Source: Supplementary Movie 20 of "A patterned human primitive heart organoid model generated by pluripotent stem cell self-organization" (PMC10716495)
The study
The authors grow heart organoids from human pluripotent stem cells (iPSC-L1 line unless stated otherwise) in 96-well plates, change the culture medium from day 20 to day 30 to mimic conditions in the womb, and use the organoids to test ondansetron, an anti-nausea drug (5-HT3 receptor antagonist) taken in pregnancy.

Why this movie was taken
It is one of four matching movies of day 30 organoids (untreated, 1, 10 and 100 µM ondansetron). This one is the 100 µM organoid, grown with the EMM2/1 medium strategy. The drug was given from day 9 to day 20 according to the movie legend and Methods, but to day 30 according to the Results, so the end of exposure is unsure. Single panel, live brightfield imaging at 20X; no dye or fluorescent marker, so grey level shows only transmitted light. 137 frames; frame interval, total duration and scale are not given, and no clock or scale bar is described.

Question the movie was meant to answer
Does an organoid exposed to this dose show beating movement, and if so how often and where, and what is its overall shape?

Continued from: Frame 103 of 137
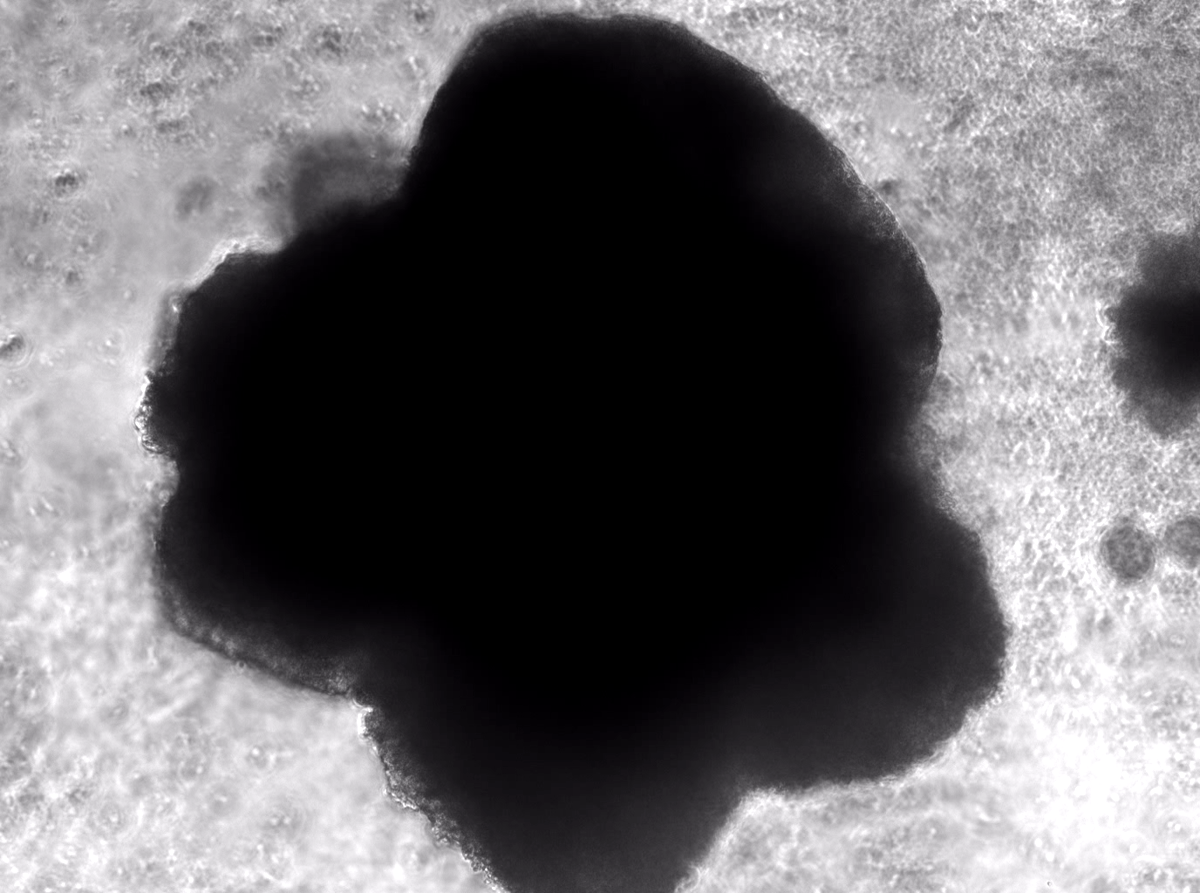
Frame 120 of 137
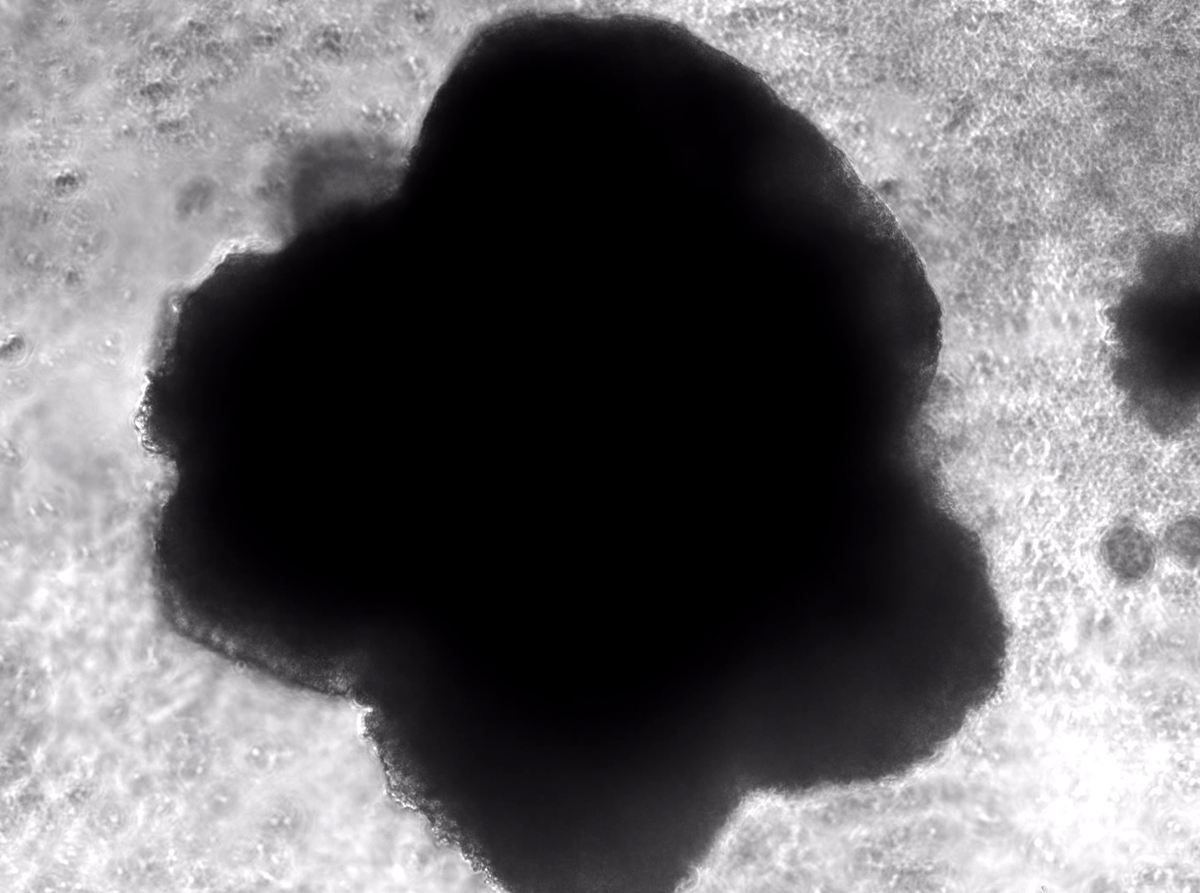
The organoid stays in diastole through frame 120. On the flank facing the separate aggregate, the grainy translucent tissue, the cleft below it and the gap to the aggregate are unchanged in every frame, and the other lobes keep their outlines too. The aggregate is also quiet.

The muscle is relaxed rather than failing, since the same margins moved at the last beat and returned fully. What sets the length of this pause is the pacemaker. In other work, pacemaker cardiomyocytes made from human stem cells beat more slowly after about day 30, as their funny current activates at more negative potentials and with slower kinetics (PMC8245366), so slow firing could come with age alone. A weaker or smaller pacemaker population after drug exposure would look the same. Calcium or voltage recording would show whether small, non-propagating depolarizations occur during the pause.

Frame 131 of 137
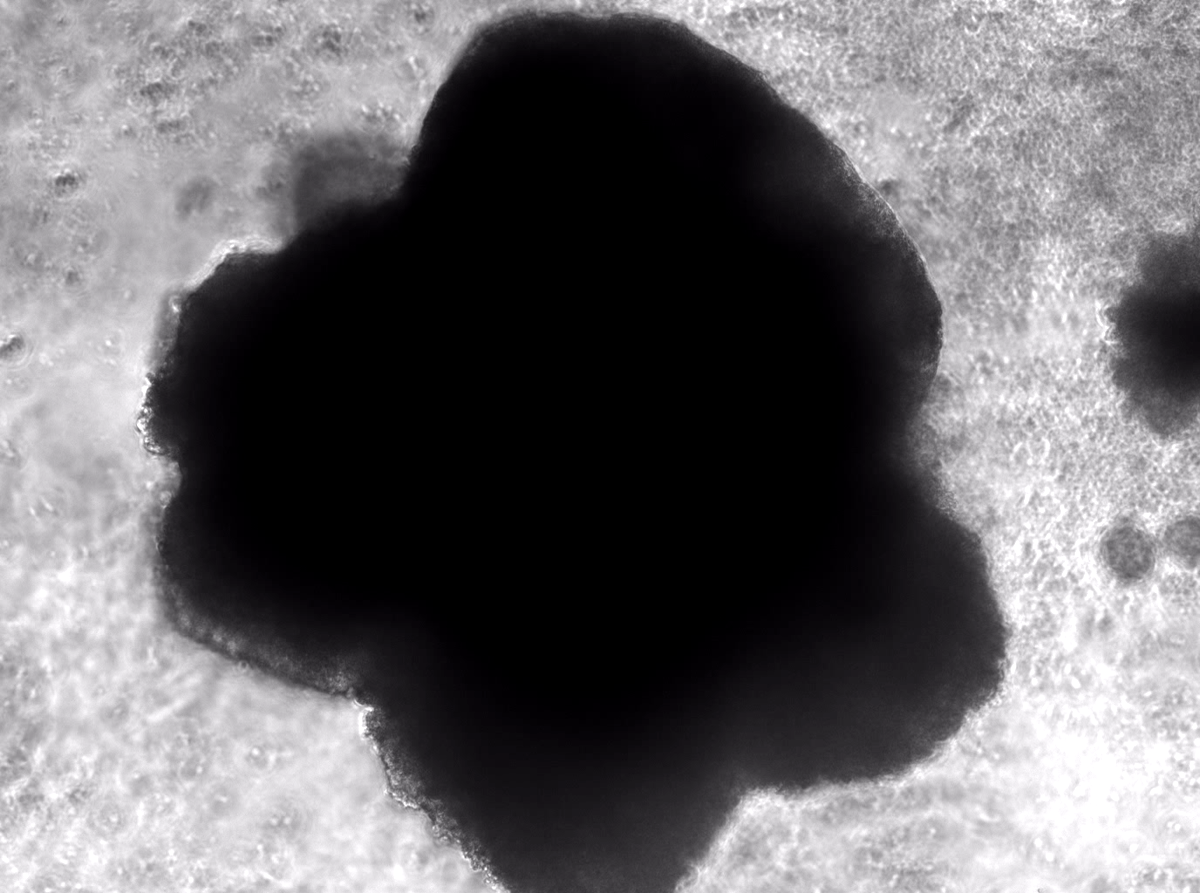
The organoid ends its pause and contracts again. It rests through frame 128, begins to move by frame 130 and reaches full excursion at frame 131. The studded flank and the cleft tissue are drawn in, the out-of-view lobe is pulled toward the body and the smooth lobe is pushed outward, just as at frames 44 and 87. At frame 130 the translucent lobe has again covered most of its travel while the other flanks are about halfway.

The interval from the last peak is 44 frames, so successive beats come about 42 to 44 frames apart, a steady rhythm with no skipped or extra beat. The same lobe leads each time, which is what a stable pacemaker site in or near it would produce, although its thinner tissue may also yield sooner. The notches shift with their lobes and recover at every beat, so contraction is not carving the lobes further; their form was probably set earlier by uneven growth or fusion.

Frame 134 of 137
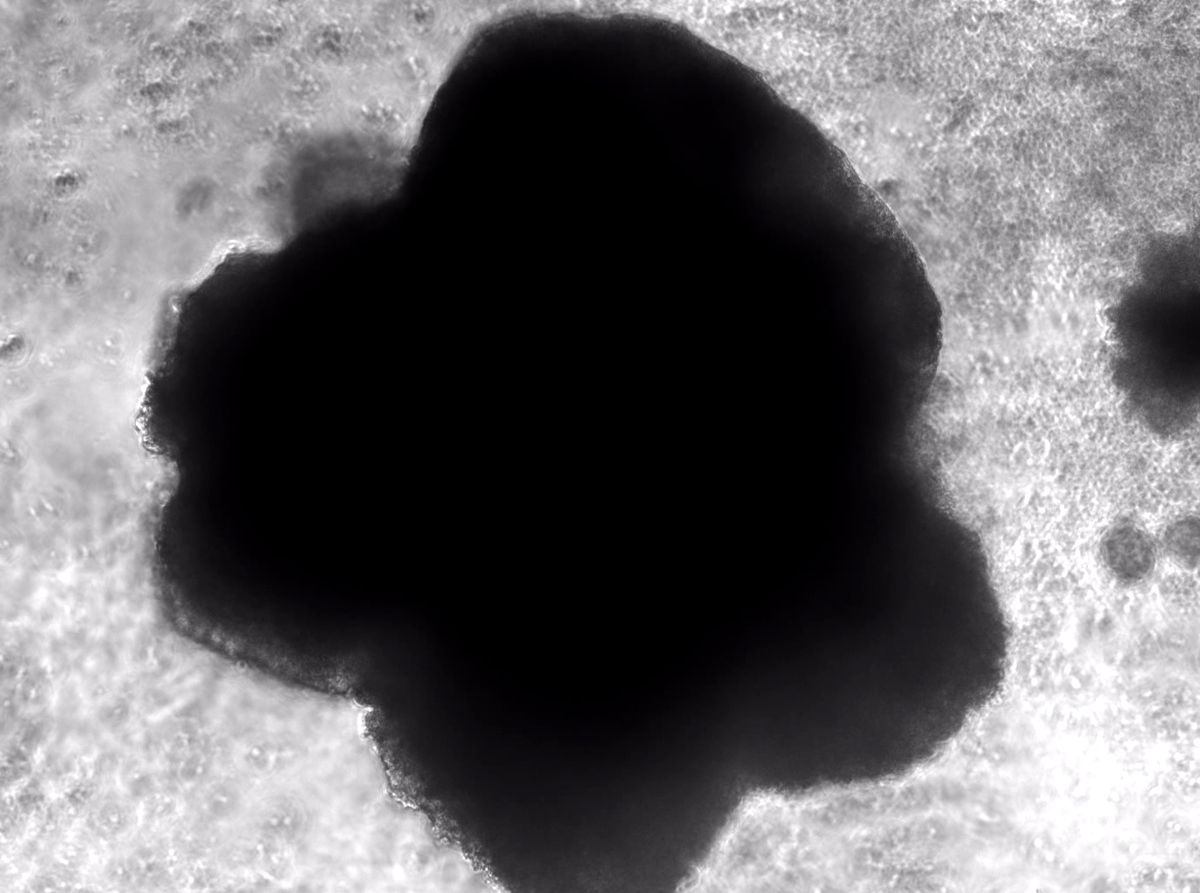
The organoid relaxes over these four consecutive frames from its contraction at frame 131. The refractile cells on the studded flank, the strip of surface tissue beside them and the paler tissue in the cleft move back outward, and by frame 134 more than half of the excursion is recovered. The translucent lobe is nearly back within two frames, ahead of the other flanks, as after the earlier beats.

The movement again peaks and decays in the same way, so shortening, calcium removal and recoil are repeatable from beat to beat. No second pull interrupts the relaxation, and no flank contracts out of turn, which argues against gross conduction block between lobes. The excursion remains very small next to the organoid's size. That could mean little muscle, weak muscle, or muscle working inside a stiff mass, since movement reports the balance of force and resistance and not force alone.

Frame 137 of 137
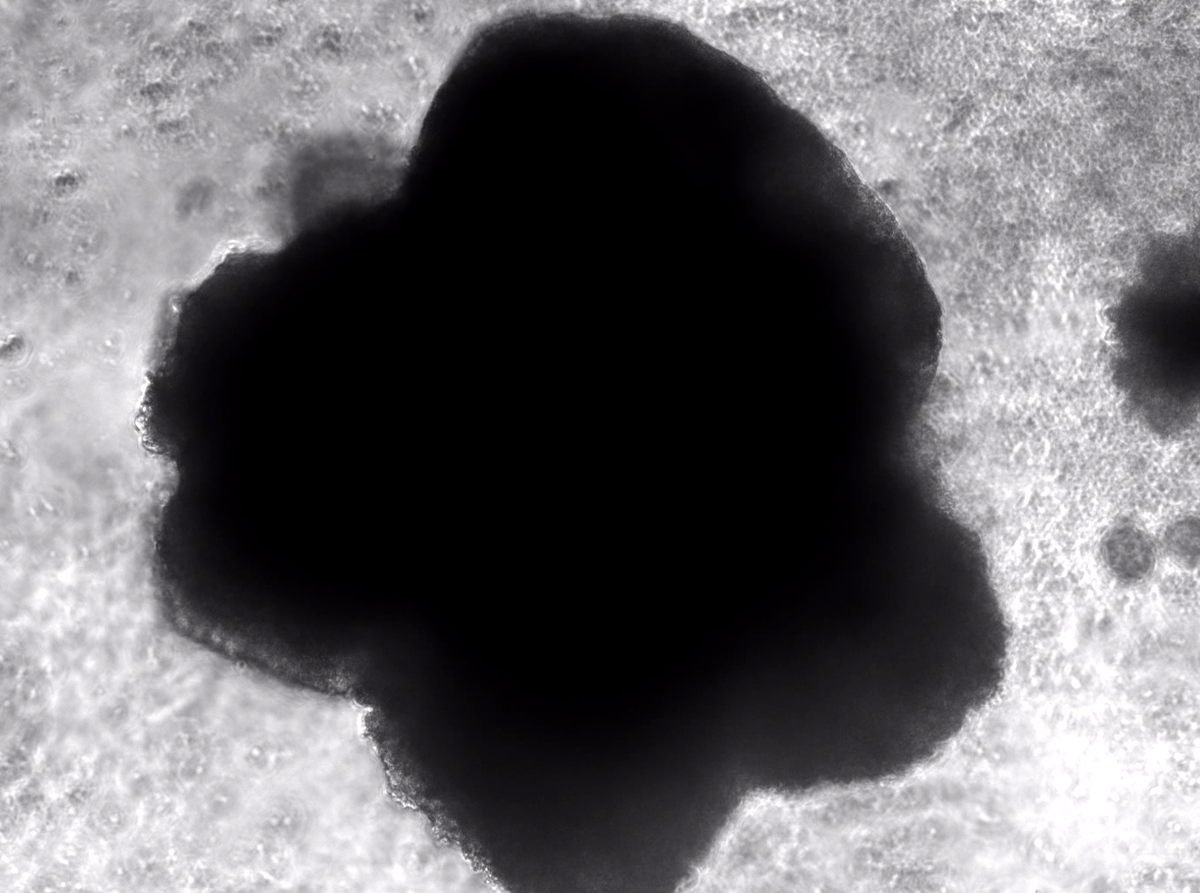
The organoid ends the movie still relaxing from its last beat. Over the final three frame steps the studded rim, the cleft tissue and the smooth lobe continue to creep toward rest, with about a quarter of the excursion left at frame 137. No new contraction begins, as expected for a rhythm with beats about 43 frames apart.

For the movie's question, this organoid is broadly lobed and beats: contractions peak at frames 2, 44, 87 and 131 and move most of the visible margin, with the translucent lobe leading slightly in the three whose onset is visible. The rhythm is regular but the excursion is small. The rate in beats per minute cannot be given without the frame interval.

The small excursion need not come from ondansetron: in other thick organoids, oxygen reaches the centre poorly, which can weaken muscle there. Whether that applies here is a guess, and a drug effect is possible but not shown by this movie alone.

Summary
In heart organoids, pacemaking cardiomyocytes depolarize, gap junctions spread the action potential, and calcium release drives sarcomeres to shorten. That chain still works in this organoid. It contracts four times, with peaks at frames 2, 44, 87 and 131. Each beat draws the studded flank and the cleft tissue inward by about a quarter of a percent of the organoid's width and pushes the smooth lobe outward. Shortening takes one or two frames; most of the recoil takes about five more, with a slow tail of several further frames. Between beats the organoid lies still in diastole. In the three beats whose onset is visible, the translucent lobe moves first and relaxes first. The excursion and interval hardly vary, and no extra twitch, contracture or breakdown appears. Ondansetron is known from other work to block hERG, but the beating shows that the muscle is not held depolarized and inexcitable.

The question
The movie answers most of it. The organoid beats, every 42 to 44 frames, and regularly; the first interval is less certain because the opening recoil is abrupt and frames may be missing there. Beating involves most of the visible margin and is largest on the studded flank and cleft, probably starting near the translucent lobe. The shape is one large, compact organoid with several broad, unequal lobes, one running out of view. Beats per minute cannot be given, because the frame interval is unknown. The matching movies beat about every 12 (untreated), 15.5 (1 µM) and 26 (10 µM) frames, and their edges move several times further. If all four share a frame interval and scale, this organoid beats about 3.6 times more slowly than the untreated one, mainly through longer pauses. With one organoid per dose this is suggestive only, and small movement does not measure force.

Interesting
First, the separate aggregate twitches by itself, around frames 8 and 72, out of step with the organoid. It probably contains cardiomyocytes with their own pacemaker and no electrical link to the organoid; I am fairly sure of the second twitch, less of the first, which overlaps a drift of the whole field. Calcium imaging and TNNT2 staining would test this.

Second, the translucent lobe leads each visible onset by less than a frame. It may hold the pacemaker, or, being thinner, may yield sooner to the same pull; I am confident of the order, not of its cause. Faster calcium or voltage mapping, and staining for HCN4, would distinguish these.

Third, the smooth lobe moves outward while the studded flank moves inward, so the organoid narrows along one axis and widens slightly along the other. Muscle may be concentrated on one side, or the mass may be shifting against its support. The studded surface cells could be dying, loosely attached or a different outer layer. TNNT2, WT1 and cell-death staining of sections, with optical coherence tomography of beating organoids, would show where the muscle and any chambers lie.

